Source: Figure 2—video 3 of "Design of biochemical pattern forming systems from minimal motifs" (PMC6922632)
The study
The authors reconstitute the E. coli Min proteins MinD and MinE in vitro, with ATP, on a glass-supported lipid bilayer under an open buffer reservoir. They strip MinE down to a short peptide that stimulates the MinD ATPase, then add back single features to test what each contributes. There are no cells in the assay.

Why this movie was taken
It tests one reduced construct, MinE(2-31)-msfGFP-His (75 nM), with MinD (0.6 µM) on DOPC:DOPG 2:1. The fragment keeps the ATPase-stimulating part and the membrane-targeting sequence, fused to monomeric superfolder GFP; most of native MinE is missing. Single panel, apparently a stitched tile scan of a whole assay chamber seen from above; the rounded outline is taken to be the chamber edge. Two colours are overlaid: green is probably the GFP-tagged MinE fragment and red probably MinD doped with Alexa647-labelled MinD, but the colour key is not stated for this movie. Scale bar 1000 µm. Frame interval and total duration are not given; many frames are duplicates.

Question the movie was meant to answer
How are the two proteins distributed on the membrane across the chamber, and does this change over time?

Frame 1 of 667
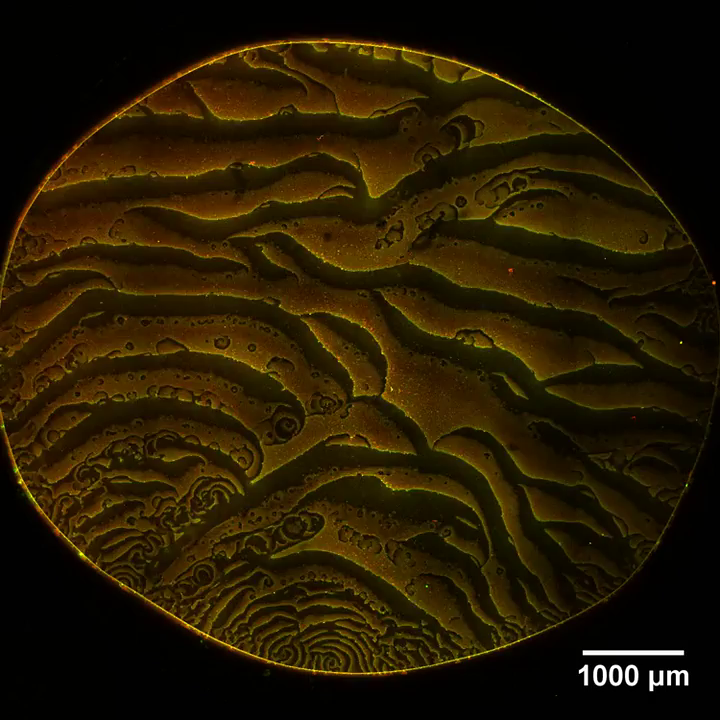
The Min system is a reaction cycle between solution and membrane. From other work, MinD with ATP dimerises, binds the bilayer and recruits more MinD, while MinE binds this MinD and stimulates ATP hydrolysis, returning MinD to solution to exchange ADP for ATP. Here MinE is reduced to its MinD-activating, membrane-targeting peptide without its native dimerisation domain, so the movie asks whether that minimum can still organise MinD in space and time.

The chamber is already strongly patterned. MinD and the fragment share broad membrane territories, often several hundred micrometres wide, separated by depleted lanes, so attachment dominates in some regions and detachment has won in others. Many borders are sharp and scalloped, with a thin rim where the probable MinE-fragment signal is relatively enriched; this may mark where detachment is strongest, as at the trailing edge of native Min waves. Small round holes dot the covered membrane, probably sites of local MinD release.

Near the lower chamber edge, bands tighten into spirals and arcs roughly 100 µm apart, suggesting an excitable or oscillatory reaction, but with no single preferred length scale. One frame cannot show whether these fronts travel, or in which direction.

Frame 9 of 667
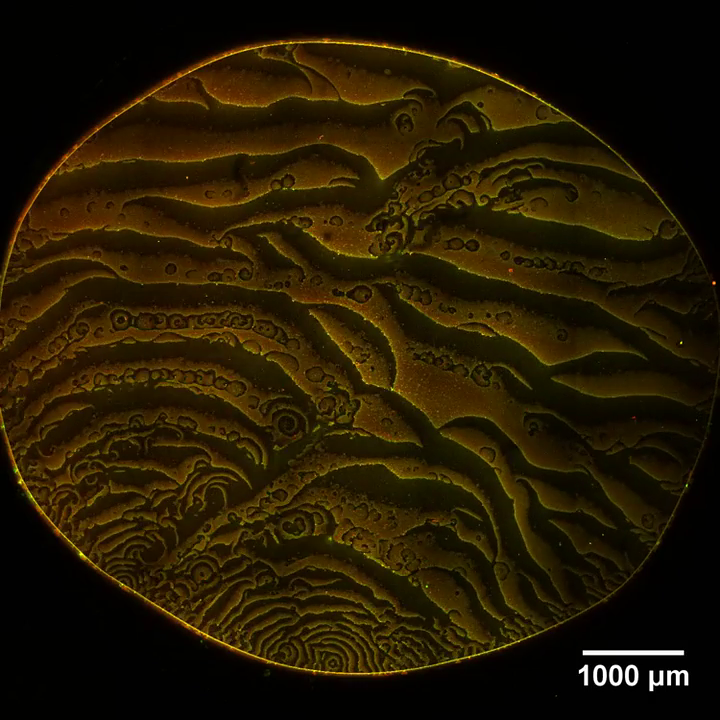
The minimal MinE fragment still drives MinD through repeated attachment and detachment: the bands travel. In the upper chamber their sharp, fragment-rich borders retreat toward the upper edge by roughly 100–150 µm, while the diffuse opposite borders advance the same way over depleted membrane. This supports reading the rim as the trailing edge. Both signals climb toward it over about 100 µm and then fall by more than half within about 40 µm, with the fragment's share highest at the rim. MinD therefore probably leaves in a sudden collapse where the fragment has built up, rather than thinning gradually. In native Min waves too, MinD binds first and MinE follows before detachment (PMC8155659). MinD itself need not travel with the wave; proteins can exchange locally through solution.

The holes behave as local detachment sources. In the arcing band at left, a row of small holes stays in place while each hole widens and neighbours merge; signal then reappears inside some, making rings. Such rebinding behind an expanding detachment front fits an excitable or oscillatory cycle. Near the chamber's upper centre, broad coverage breaks into curled fragments, probably because new fronts collide and leave free ends. Fine waves are thus gaining ground on the broad bands here.

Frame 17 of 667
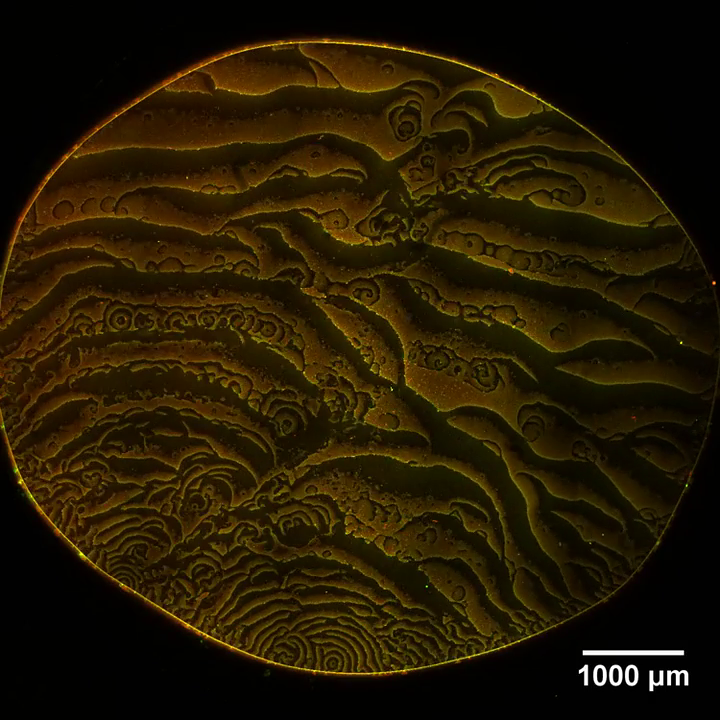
The trailing edge of MinD release keeps sweeping toward the upper chamber edge, covering roughly another 100–140 µm in the upper bands, and it now runs into holes that opened ahead of it. At left, an isolated hole widens until the retreating border reaches it and becomes a scallop, so the scalloped borders seen at the start arise at least partly this way.

Holes also keep nucleating: right of centre, scattered pits widen into a nearly continuous chain. These chains run parallel to the bands, suggesting that membrane covered at about the same time becomes prone to MinD release together; membrane defects could add to this.

Several holes have become local wave sources. MinD and the fragment rebind inside them, giving nested rings or hooked, spiral-like fronts, including an enlarging one near the upper centre. Centres stay nearly fixed as bands move past, as expected for self-renewing attachment–detachment cycles. Nearby, the fragmented patch has partly cleared, but curled pieces persist in it.

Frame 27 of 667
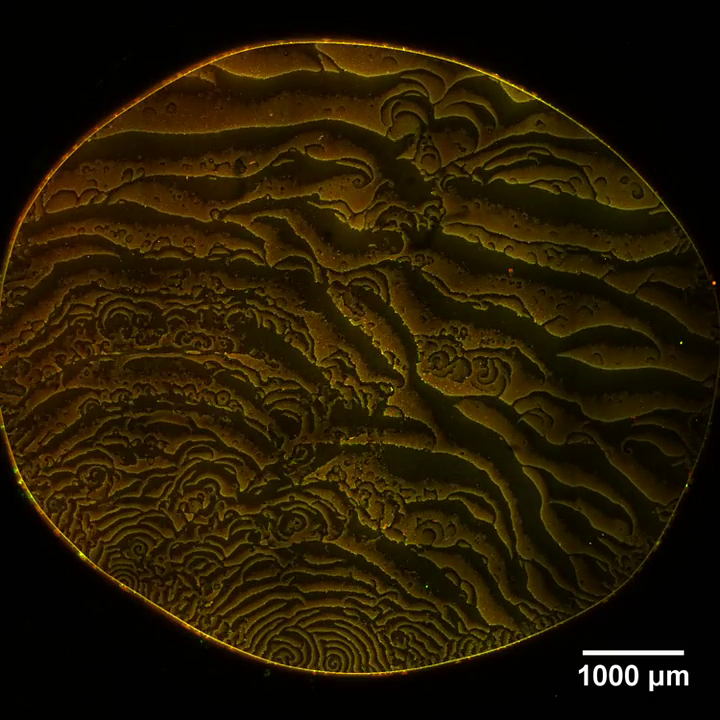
Local detachment sources are now turning broad bands into trains of narrower waves. Right of centre, the chained holes fuse into a continuous release line running along the band. MinD and the fragment rebind behind it while the old trailing edge consumes the strip below, so one broad wave becomes two narrower ones. At left, the row of rings has likewise broken into many short, nested arcs.

Near the upper centre, the sweeping border opens the lower side of the nested rings, leaving arcs with free ends. Just below and to the left, a band's free end curls into a hook, as wave tips do in other excitable media, where recently active zones are temporarily refractory. In the fragmented patch, curled pieces still persist, probably maintained by local rebinding. Two neighbouring spirals right of centre enlarge and meet. At the upper chamber edge, a covered patch shrinks to a sliver with no visible reflected wave.

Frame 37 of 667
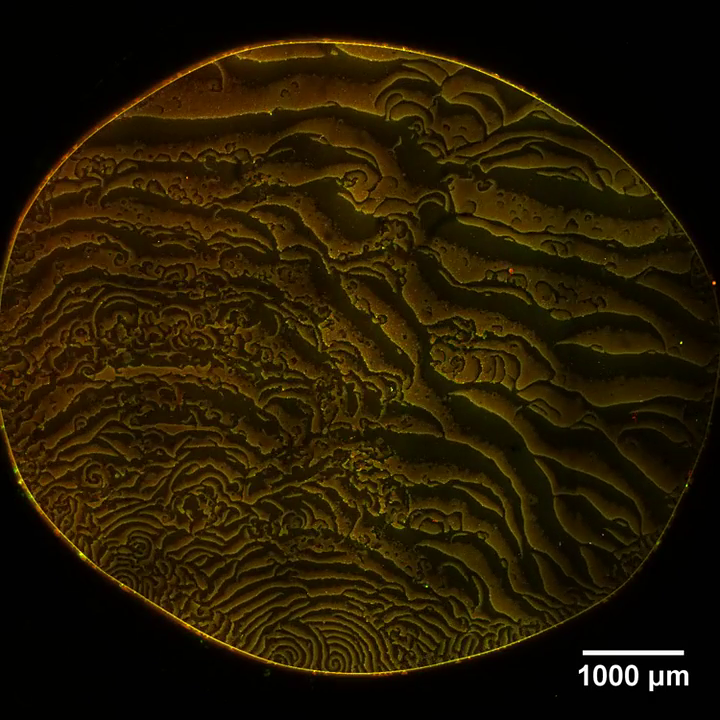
Local sources are now competing. Right of centre, the two meeting spirals do not persist as equals: the left core stays in place, while the region of the right one becomes a train of about four arcs bulging away from it. Probably the left core cycles faster and its waves overran its neighbour, as happens in other excitable media, though the core's rotation is not resolved well enough to time it.

Wave breaks are also becoming sources. In the upper centre, the hooked band end winds into a compact spiral, and from the fragmented patch one curled piece grows into an arch over cleared membrane, which strengthens the case for local rebinding.

Hole chains open in further bands at upper left and right of centre, so broad coverage keeps giving way to finer waves. Meanwhile the uppermost trailing edge advances about another 150 µm and the edge sliver vanishes; the spirals near the lower edge persist.

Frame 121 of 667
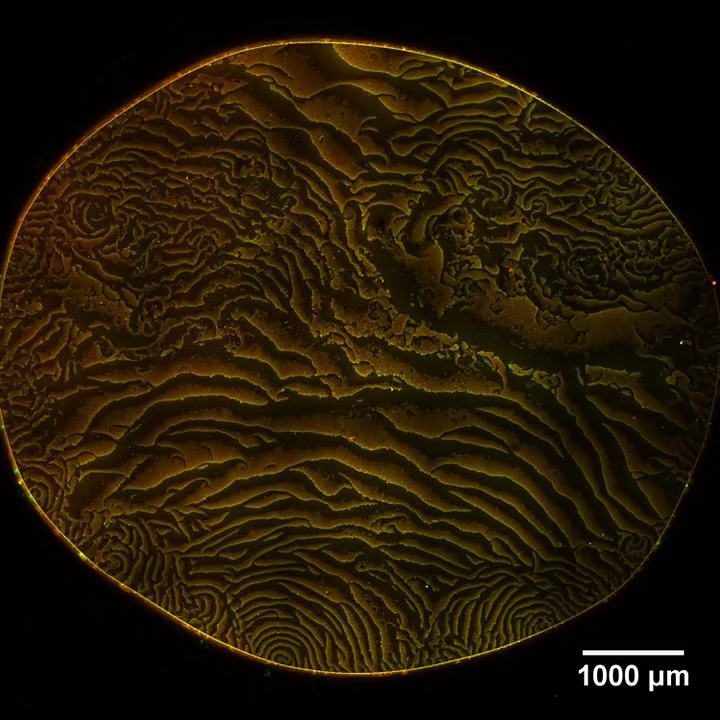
The same minimal cycle now sustains two opposite trends: waves become finer in the upper half and more orderly below. In the upper half, MinD release through hole chains and wave breaks has replaced most broad bands with short fronts and small spirals, first on the left and then on the right. Below, disordered arcs give way to long, parallel trains that widen away from the lower edge. A concentric source persists there, and another becomes clear farther right. Their fronts meet along a seam without evident crossing, consistent with mutual annihilation in refractory membrane; steady emission probably helps clear the fragments.

Broad coverage can also return. Right of centre, a depleted lane several hundred micrometres wide opens, then a broad MinD–fragment band forms above it and its diffuse border advances downward into the lane. Perhaps neighbouring patches recovered together and rebound MinD almost in phase.

Correction: broad bands do not simply give way to finer waves; the length scale changes both ways.

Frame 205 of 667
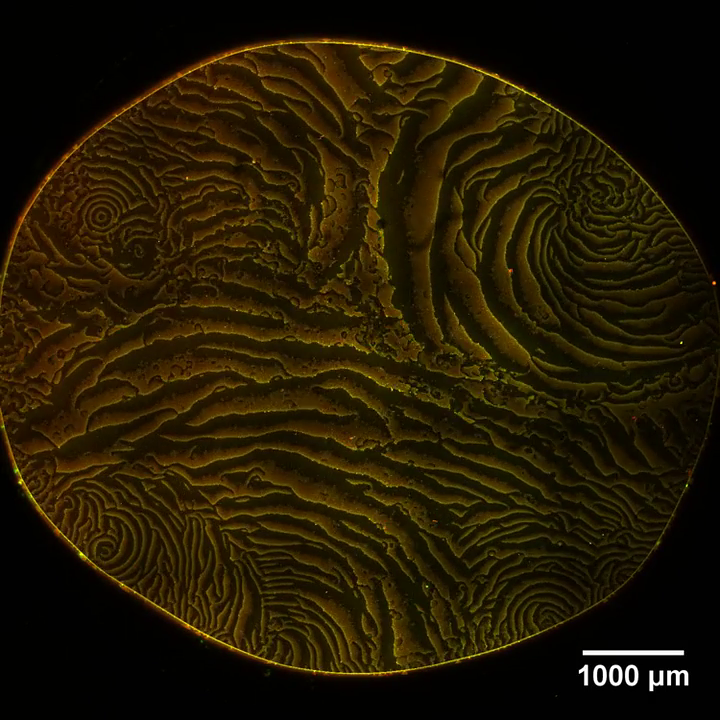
The minimal cycle is now organising itself into a few large domains, each driven by its own source. In the upper right, the small spirals and broad patches give way to nested MinD–fragment arcs several millimetres across, curving around a still-disordered cluster of small waves near the edge. Sharp, fragment-rich borders face the cluster and diffuse ones face outward, so these waves travel away from it. Spacing grows from roughly 150 µm nearby to several hundred micrometres outside, perhaps because outer membrane has longer to recover and reload MinD.

Where these waves meet those from below and from the left, coverage repeatedly breaks into holes and shreds, leaving a ragged seam rather than crossing fronts, which again suits mutual annihilation. At upper left, a compact ring source becomes clear. The lower-left spiral's train spreads and crowds the lower-centre source, whose rings become disordered. Cycling rate does not obviously explain this: the lower-centre source had been returning about every 6 frames, the lower-left waves about every 6.5–9.

Correction: the returning broad band was probably the outermost wave of this upper-right train, not just in-phase recovery, since a release edge cleared it from the source side and another band followed.

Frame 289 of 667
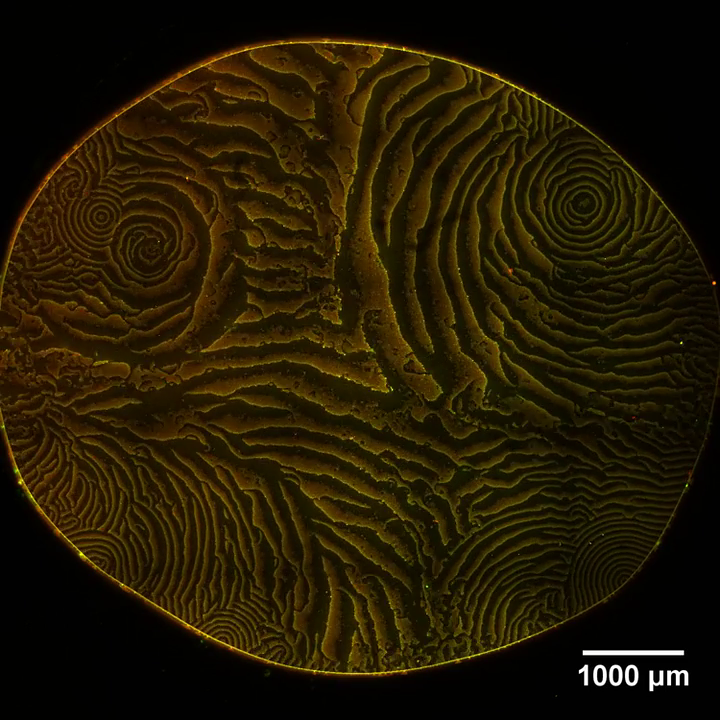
Neighbouring sources keep competing, and the winners are taking over larger, more regular domains. In the upper right, the disordered cluster that fed the large arcs resolves into one compact source ringed by MinD–fragment waves about 85 µm apart, probably because its fastest cycling core overran the others. Its train becomes more closely spaced, and the seam with the upper-left waves shifts roughly 400–500 µm away from it. That fits colliding fronts annihilating, with the more frequent source gaining membrane.

At upper left, the messy patch beside the ring source winds into a spiral whose waves spread and clear the surrounding fragments; the two sources now coexist. Along the lower edge, the lower-left train overruns the old lower-centre core, but a new fine source soon forms several hundred micrometres to its left. At the lower-right edge, a source emitting very fine waves, about 60 µm apart, expands against the older concentric source beside it; it cycles every 5–6 frames, its neighbour about every 7.

Holes and shreds now concentrate along seams, while membrane near sources is paced regularly. Without native MinE's dimerisation domain, the cycle thus still supports long-range order, though no single wavelength has emerged.

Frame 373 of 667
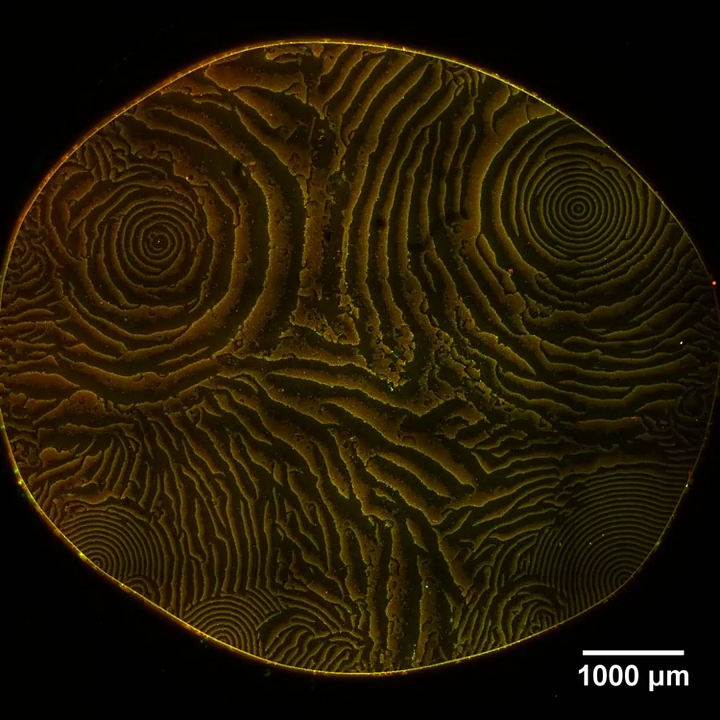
Several fine sources converge on one rhythm, yet rhythm alone does not decide which survives. At upper left the spiral's MinD–fragment waves overrun the neighbouring ring source, although the ring cycles faster, about every 6 frames against 7–9 for the spiral. Ordinary pacemaker competition would favour the ring; perhaps thin, frequent waves carry too little MinD to stop the spiral's broader ones. The spiral's train also meets the upper-right train: the stack of short bands between them is squeezed from both sides until the two trains face each other across one ragged seam.

The upper-right core becomes more regular. Its spacing falls from about 85 to 60 µm as its period shortens from roughly 8–9 to 6 frames. A broad band marks the advancing border of this domain, probably where membrane left unswept for longer had reloaded with MinD.

The fine-wave source at lower right consumes its slower neighbour, leaving a small disordered patch with curled waves, while the lower-left and new lower-centre sources grow finer or larger. All four now emit waves about 60 µm apart every 5–6 frames, which suggests a lower limit set by the reaction itself.

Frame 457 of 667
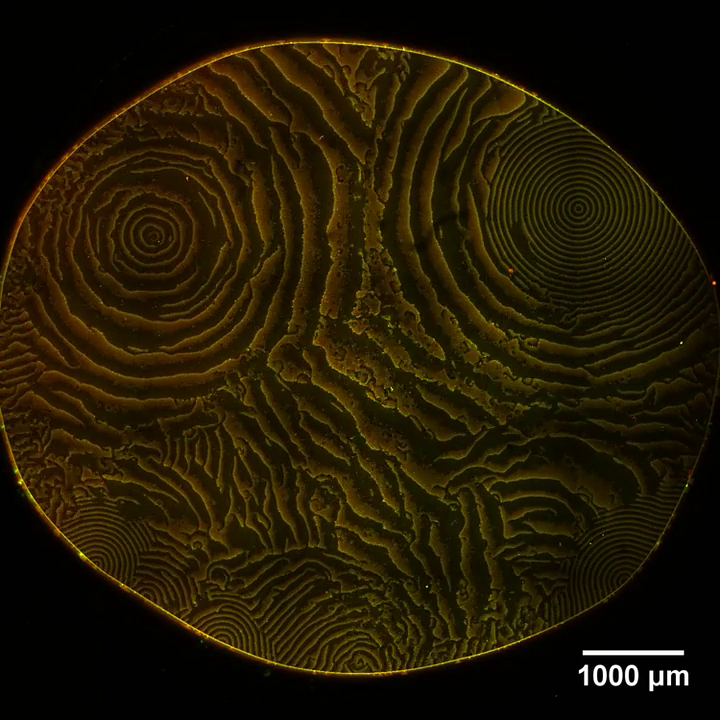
Fast cycling at a core does not secure distant membrane, because many waves never get that far. The upper-right core extends its regular MinD–fragment rings from roughly 400–600 to nearly 1000 µm in most directions, with spacing steady near 60 µm and period near 6 frames. Beyond them many rings end, and the waves that continue form fewer, broader bands, which elsewhere in this chamber move at roughly 13–15 µm per frame against 10 for the fine rings. The outer train therefore delivers waves less often than its core, and its seam with the upper-left train shifts about 300–400 µm toward it. The upper-left core first tightens to about 70 µm and then loosens to about 90 µm, yet its outer train gains membrane.

Along the lower edge, the fine lower-left and lower-right domains lose their outskirts. At the lower-right flank the thin waves fail, a depleted crescent opens, and a broad band forms there and starts outward. Between the two domains a new compact source organises from curled waves.

Thin waves may be intrinsically unstable far from a core, or local protein supply may be shifting; this movie cannot separate these.

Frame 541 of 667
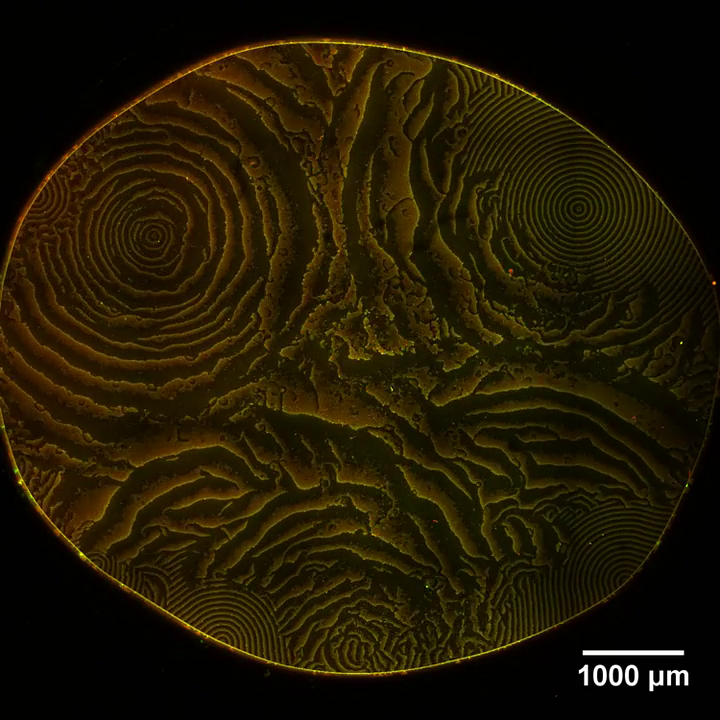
The sources continue to trade membrane, and the fine trains now visibly fail away from their cores. The upper-right core still paces regular MinD–fragment rings every 6 frames, about 60 µm apart, and they spread along the upper edge. On its lower and left flanks, however, broad coverage intrudes and the rings break into short pieces with holes and free ends. Such far-field breakup, known in other excitable media, favours that option from my last note, though locally uneven protein supply remains possible.

Waves from the lower-edge region meanwhile organise into broad, fanning trains. Their release borders face the lower edge as they advance, replacing the diagonal bands. At right, the broad band that formed on the flank of the lower-right fine domain leads such a train and gains roughly 900 µm toward the upper-right domain. Shreds concentrate where these trains meet the two upper ones, again suggesting annihilation. The lower-left source is nearly overrun, while its neighbour grows.

The upper-left core tightens into the same fine mode, about 60 µm and 6 frames, while its waves farther out stay near 150 µm apart. Its train reaches the left edge, where a small ring source appears, yet its seam with the upper-right train shifts back toward it.

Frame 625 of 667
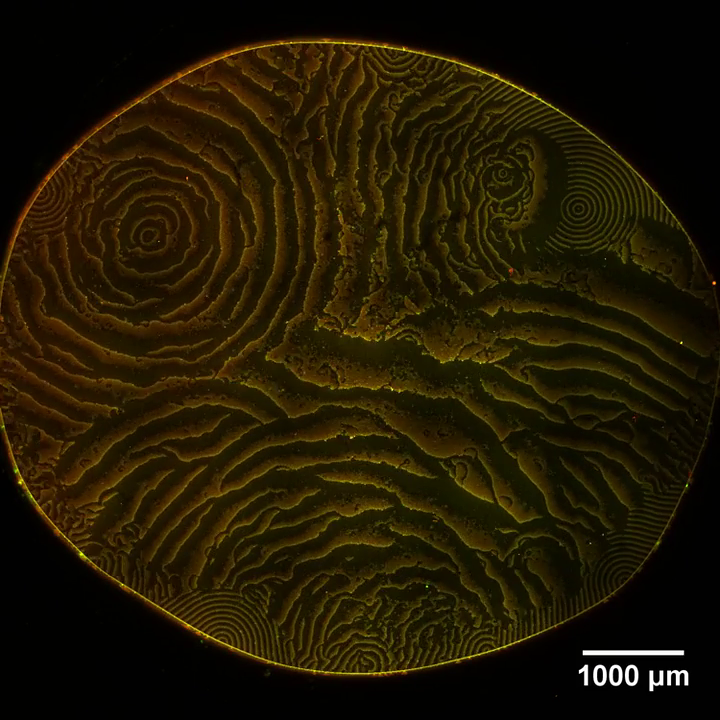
Far-field breakup now produces a new source. Left of the upper-right core, fine MinD–fragment rings break into short pieces, from which a compact knot appears and grows into nested rings. A depleted crescent opens between the two sources, and a broad band from the new one faces the old core across it. The old core keeps its spacing of about 60 µm and its 6-frame rhythm, but its rings now reach only about 200 µm on the left and 450–500 µm below, while the train from below invades its lower flank. Its centre therefore still cycles at full pace; the waves fail farther out, perhaps because membrane state or local protein supply differs there.

The fine lower-right domain shrinks by roughly half, while the lower train joins into long, parallel arcs. Where it meets the upper trains, shreds keep reforming, though their triangular patch narrows as the bands above become more regular. Another small source appears at the top edge.

The upper-left core leaves the fine mode again: its tight inner rings break up, and waves re-form about 120 µm apart near the centre, with roughly 180 µm farther out.

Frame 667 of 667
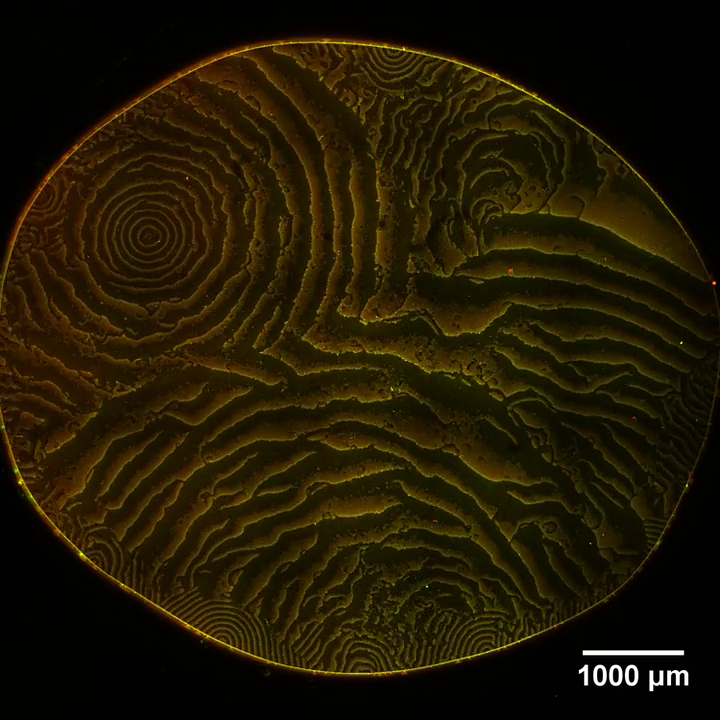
Even a well-organised, undiminished core proves expendable: the minimal cycle loses its regular upper-right source. The depleted crescent moves over the core from the left while broad MinD–fragment bands advance from below, cutting its rings to a sliver at the chamber edge and then erasing it. The core had not slowed; it kept its 6-frame rhythm almost until it was reached, whereas the invading bands return only every 15–20 frames. This is the reverse of ordinary pacemaker competition. Perhaps thin waves, which carry less MinD at their peaks, cannot annihilate a broad wave, or the two are alternative modes whose balance shifts with membrane state or protein supply. The lower-right fine source, which also kept its rhythm while it shrank, is almost gone.

The upper-left core instead emits fresh rings about 80 µm apart, spreading inside its older, wider waves, while its outer train pushes the right-hand seam back by a few hundred micrometres. The triangular patch narrows towards a seam, and a fine source becomes clearer at the lower edge.

Thus the fragment sustains travelling MinD waves to the end, with a common finest spacing among fine sources but no settled wavelength for the chamber and no permanent pacemaker.

